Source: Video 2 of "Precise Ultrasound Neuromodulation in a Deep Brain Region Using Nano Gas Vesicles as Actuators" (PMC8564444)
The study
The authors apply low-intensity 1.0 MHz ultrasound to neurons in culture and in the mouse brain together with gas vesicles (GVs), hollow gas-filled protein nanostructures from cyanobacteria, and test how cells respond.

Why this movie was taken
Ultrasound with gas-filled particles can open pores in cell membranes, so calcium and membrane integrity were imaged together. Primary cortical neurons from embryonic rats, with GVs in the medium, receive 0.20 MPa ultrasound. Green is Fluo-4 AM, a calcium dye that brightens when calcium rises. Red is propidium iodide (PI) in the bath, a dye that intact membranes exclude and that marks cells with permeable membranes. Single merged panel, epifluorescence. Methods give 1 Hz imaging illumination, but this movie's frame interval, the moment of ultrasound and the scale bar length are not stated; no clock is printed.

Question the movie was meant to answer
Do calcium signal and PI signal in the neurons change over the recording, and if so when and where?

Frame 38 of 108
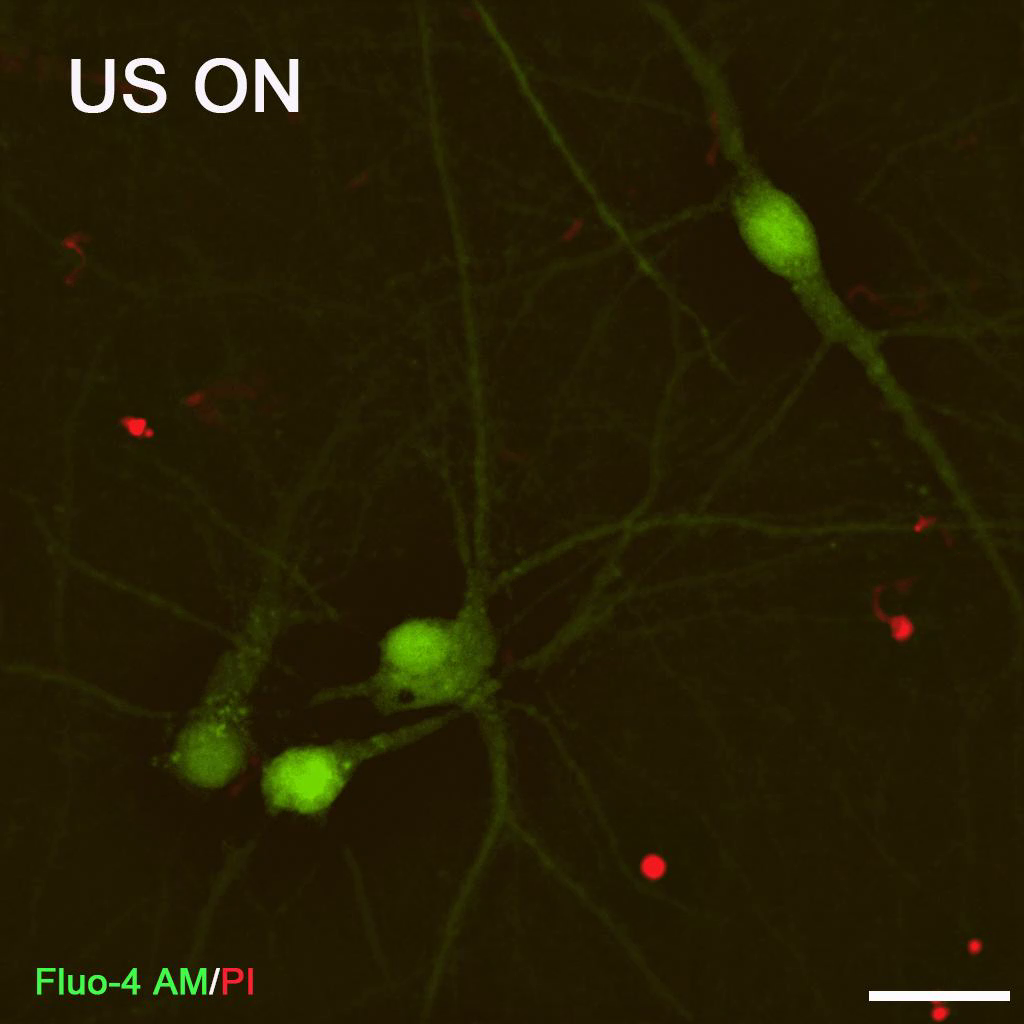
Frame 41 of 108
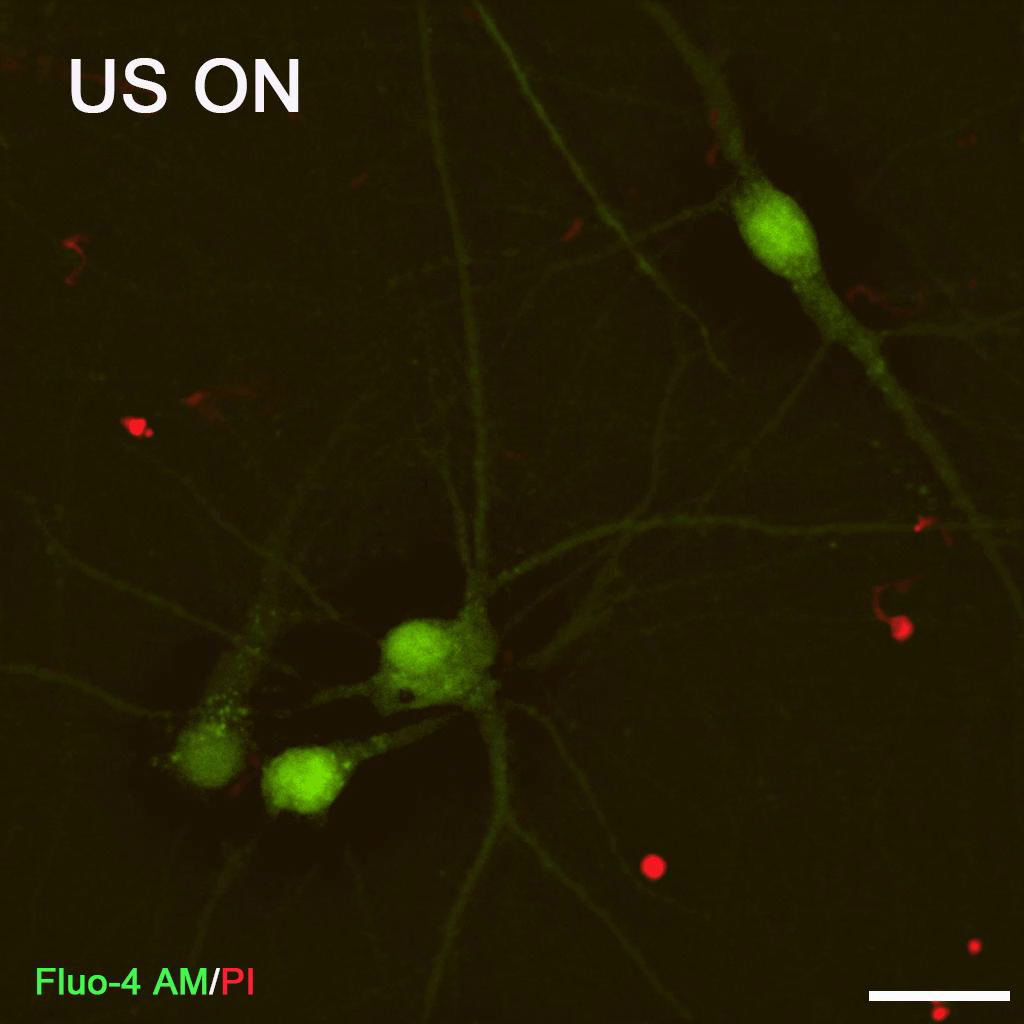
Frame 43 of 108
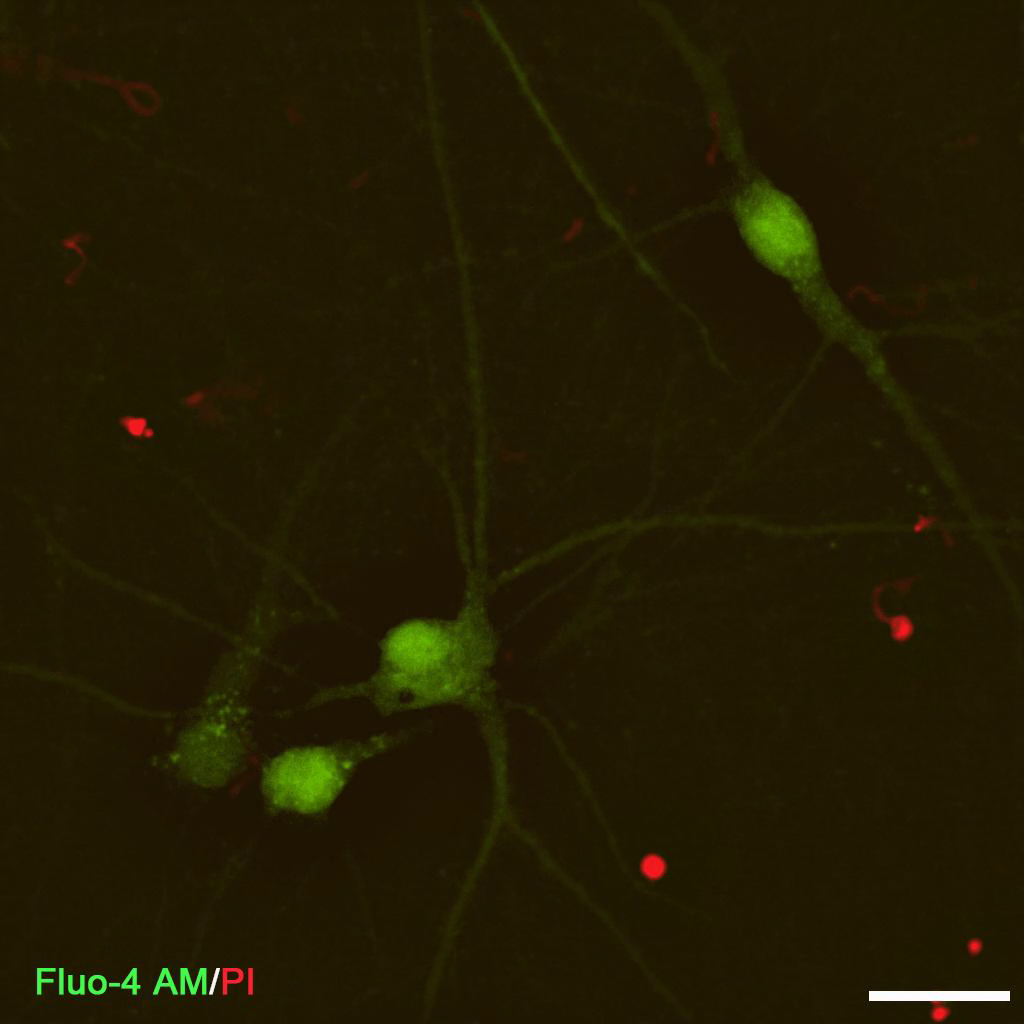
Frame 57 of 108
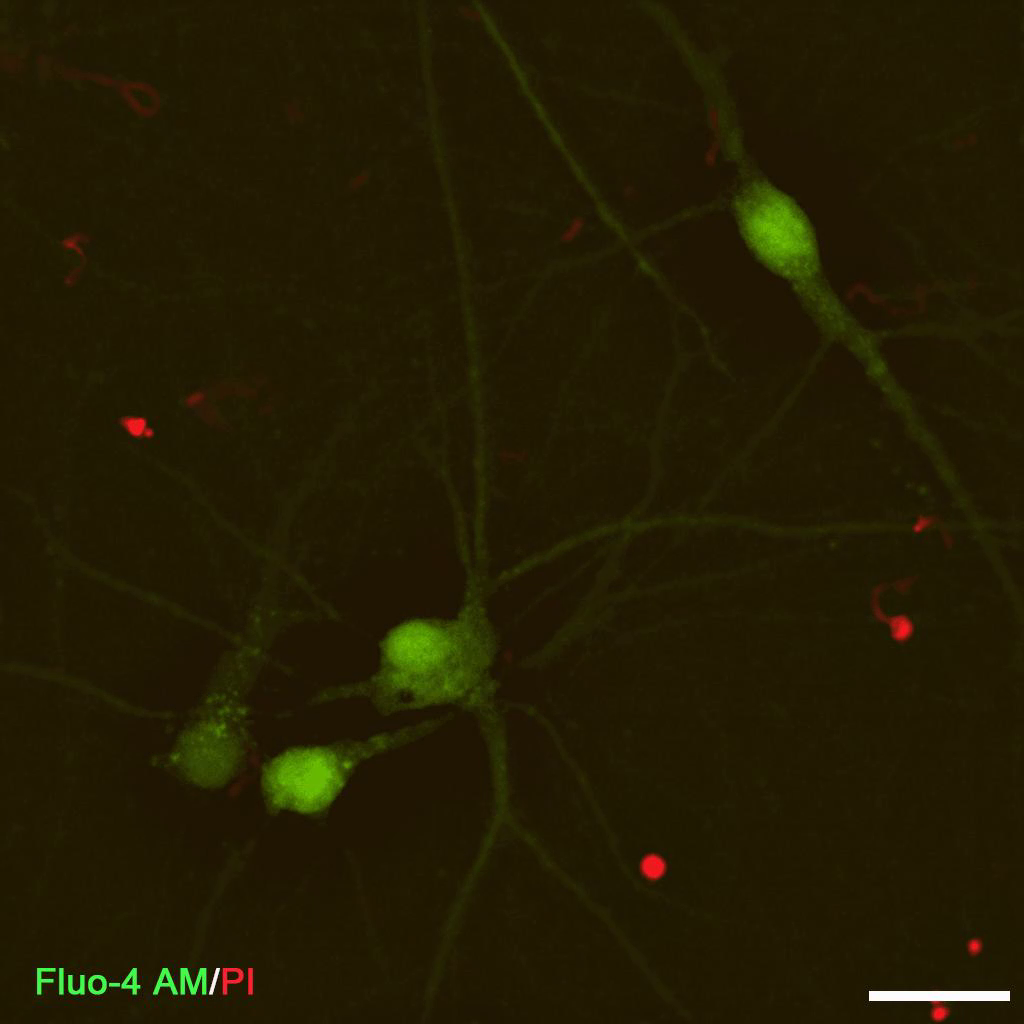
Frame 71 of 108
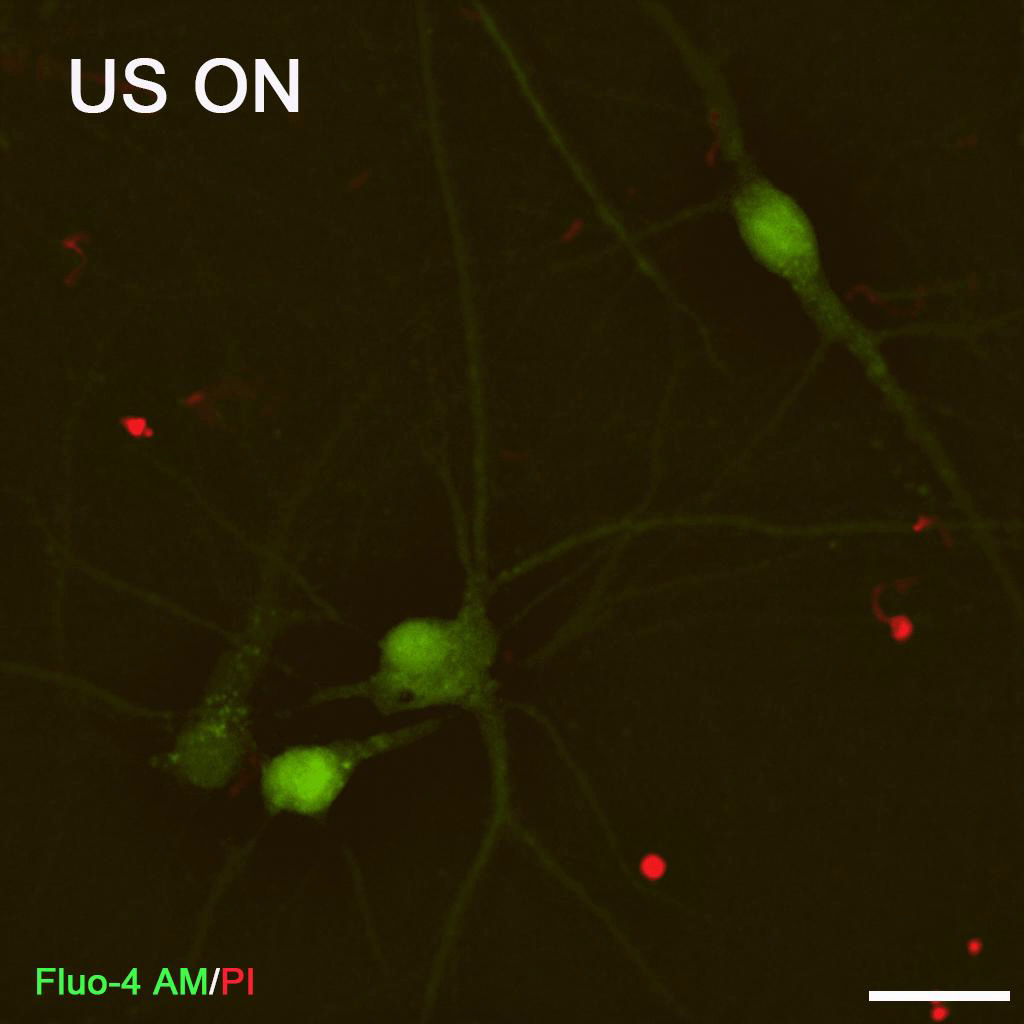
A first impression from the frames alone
Strong and weak responses tend to alternate, and the exposure gap alone does not explain it. Seen, using the labelled exposures: 38 strong, 41 small, 47 and 56 strong, 60 smaller, 65 strong, 71 nearly absent, 78 strong, 83 small, 91 strong. From 56 to 91 the responses alternate. The gap is not sufficient: 65 is strong after five frames, 71 nearly absent after six, and 83 small but 96 strong after the same five. This weakens the earlier reading that recovery time sets the size. Inference: a large response may leave refractoriness that lasts past the next exposure, such as synaptic vesicle depletion, a slow afterhyperpolarization, store depletion or channel inactivation. Variable acoustic drive or gas-vesicle supply, or sampling at different phases of a fast transient, could also do it.

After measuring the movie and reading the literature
Neurite responses alternate briefly; cell bodies do not
In the single field available, fine nerve-cell branches tended to flash less with calcium at a labelled ultrasound pulse that followed a big flash (7 of 10 times), but the cell bodies showed no reliable sign of this, strict alternation was not shown, and the cause was not tested.

First, what is missing or came out against. There is one field with this protocol, no pulse log, pressure record, clock, blocker or no-ultrasound recording, so cause is untested. The only other movie shows a steady decline over five pulses in all five regions, not alternation, though with another indicator and longer, regular gaps. And none of three somata shows a significant effect of the previous response.

Neurons bathed in gas vesicles flash with calcium at 20 labelled pulses, 2 to 9 frames apart. From 56 to 91 neurite rises are 6.1, 3.0, 7.7, -0.4, 7.2, -0.3 and 6.0, as the reader saw. The near-failure at 71 is the clearest part, although one neighbouring soma still rose by 11. Gap is not sufficient: after six frames neurites gain 8.1 at 47 and 0.6 at 71.

Strict alternation does not hold. The small 83 event begins at frame 82, before its label, in the left cell and neurites; counting that, the left cell gains 28 rather than 11 and its peaks at 78 and 83 match. Over all 20 pulses reversals are no commoner than in shuffled order. Event 96 is large after large 91.

What remains is narrower. In neurites a big response was followed by a small one 7 of 10 times and a small by a big 6 of 9. Given gap and baseline, partial correlation with the previous size is -0.60 (p=0.007), similar in every mask, stable to leaving out any pulse, and of the same sign outside 56-91. Without 41, 71 and 83 it is marginal (p=0.049), and with gap alone the anatomical mask gives p=0.056. The p values are not corrected for regions tried. Masks share one field and are not replicates. In the centre cell the sign depends on the model.

The paper plots regular peaks at regular spacing (Figs 2e, 3b, S2d) and shows this experiment only as stills and bars (Figs 3a, S3a). It does not mention the variation.

History-dependent responses are established in electrically driven rat cortical cultures. Ultrasound responses can persist under synaptic block, and gas-vesicle cavitation fades over pulses, so neither network nor actuator can be singled out. I conclude that amplitude variability is real, a neurite history effect is suggestive in one field, and alternation is overstated. If biological, it is most likely an ultrasound example of known refractoriness.

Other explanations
Label, exposure or sampling jitter plus chance, no memory (about 25%). FOR: 82 rises before its label; 40/41 split; unlabelled left-cell rises at 49 (+7.2), 82 (+17.0), 101 (+9.3); soma null; many regions tried. AGAINST: 71 stays near absent in left cell and neurites in adjacent frames; neurite correlation survives dropping 41, 71, 83, barely (p=0.049).

Variable acoustic drive or gas-vesicle supply (about 15%). FOR: GV cavitation fades within about four pulses in PMC11811905 (different acoustics, no cells); no per-pulse record here. AGAINST: a uniform drop does not fit one soma responding at 71 while others do not; fading alone predicts decline, not recovery.

Spontaneous bursts mixed with or marked as pulses (about 7%). FOR: irregular labels, unlabelled rises, no no-US movie. AGAINST: flat first eight frames; 71 labelled despite little response.

Cell-intrinsic refractoriness as sole cause, e.g. store depletion, channel inactivation, slow afterhyperpolarization (about 3%). Untested; the paper's thapsigargin trace is single-pulse (Fig. 3e). The soma result gives it no support.

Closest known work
Nearest: PMC3240185 (opened in full), rat cortical cultures, electrical stimuli: response length grows and saturates with time since the last burst; recovery depends on burst size. Same: history-dependent evoked response. Left as new: only the stimulus (GV plus ultrasound), the neurite calcium readout, and a dependence on previous size beyond gap in one field.

PMC4505148 (passages): network-wide refractoriness after evoked bursts; 2-15 s recovery with GABA-A blocked, much faster in controls; synaptic depression proposed.
PMC8789820 (passages): ultrasound alone, mouse cortical neurons, 20 s spacing, repeatable, hardly changed by AP5/CNQX.
PMC11811905 (passages): GV cavitation falls over successive pulses; no cells.
PMC4337383 (passages): spontaneous bursts disrupt stimulus responses; distant.
The calcium-alternans search returned cardiac papers (abstracts only). In nine searches of open papers I found no report of alternating GV-ultrasound responses.

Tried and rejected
Misplaced soma regions in a check were discarded and redone in a check. Strict alternation over all 20 pulses: not supported. Gap as sole determinant: rejected by same-gap pairs. Drift and saturation: rejected. Mask bias, leave-one-out, trend and small-sample bias as the whole neurite result: not enough. Extension to somata: rejected for left, small and right; the centre cell's sign depends on the model. Repeat in Video 1: absent. Searches for neuronal alternans and ultrasound desensitisation: no direct match.

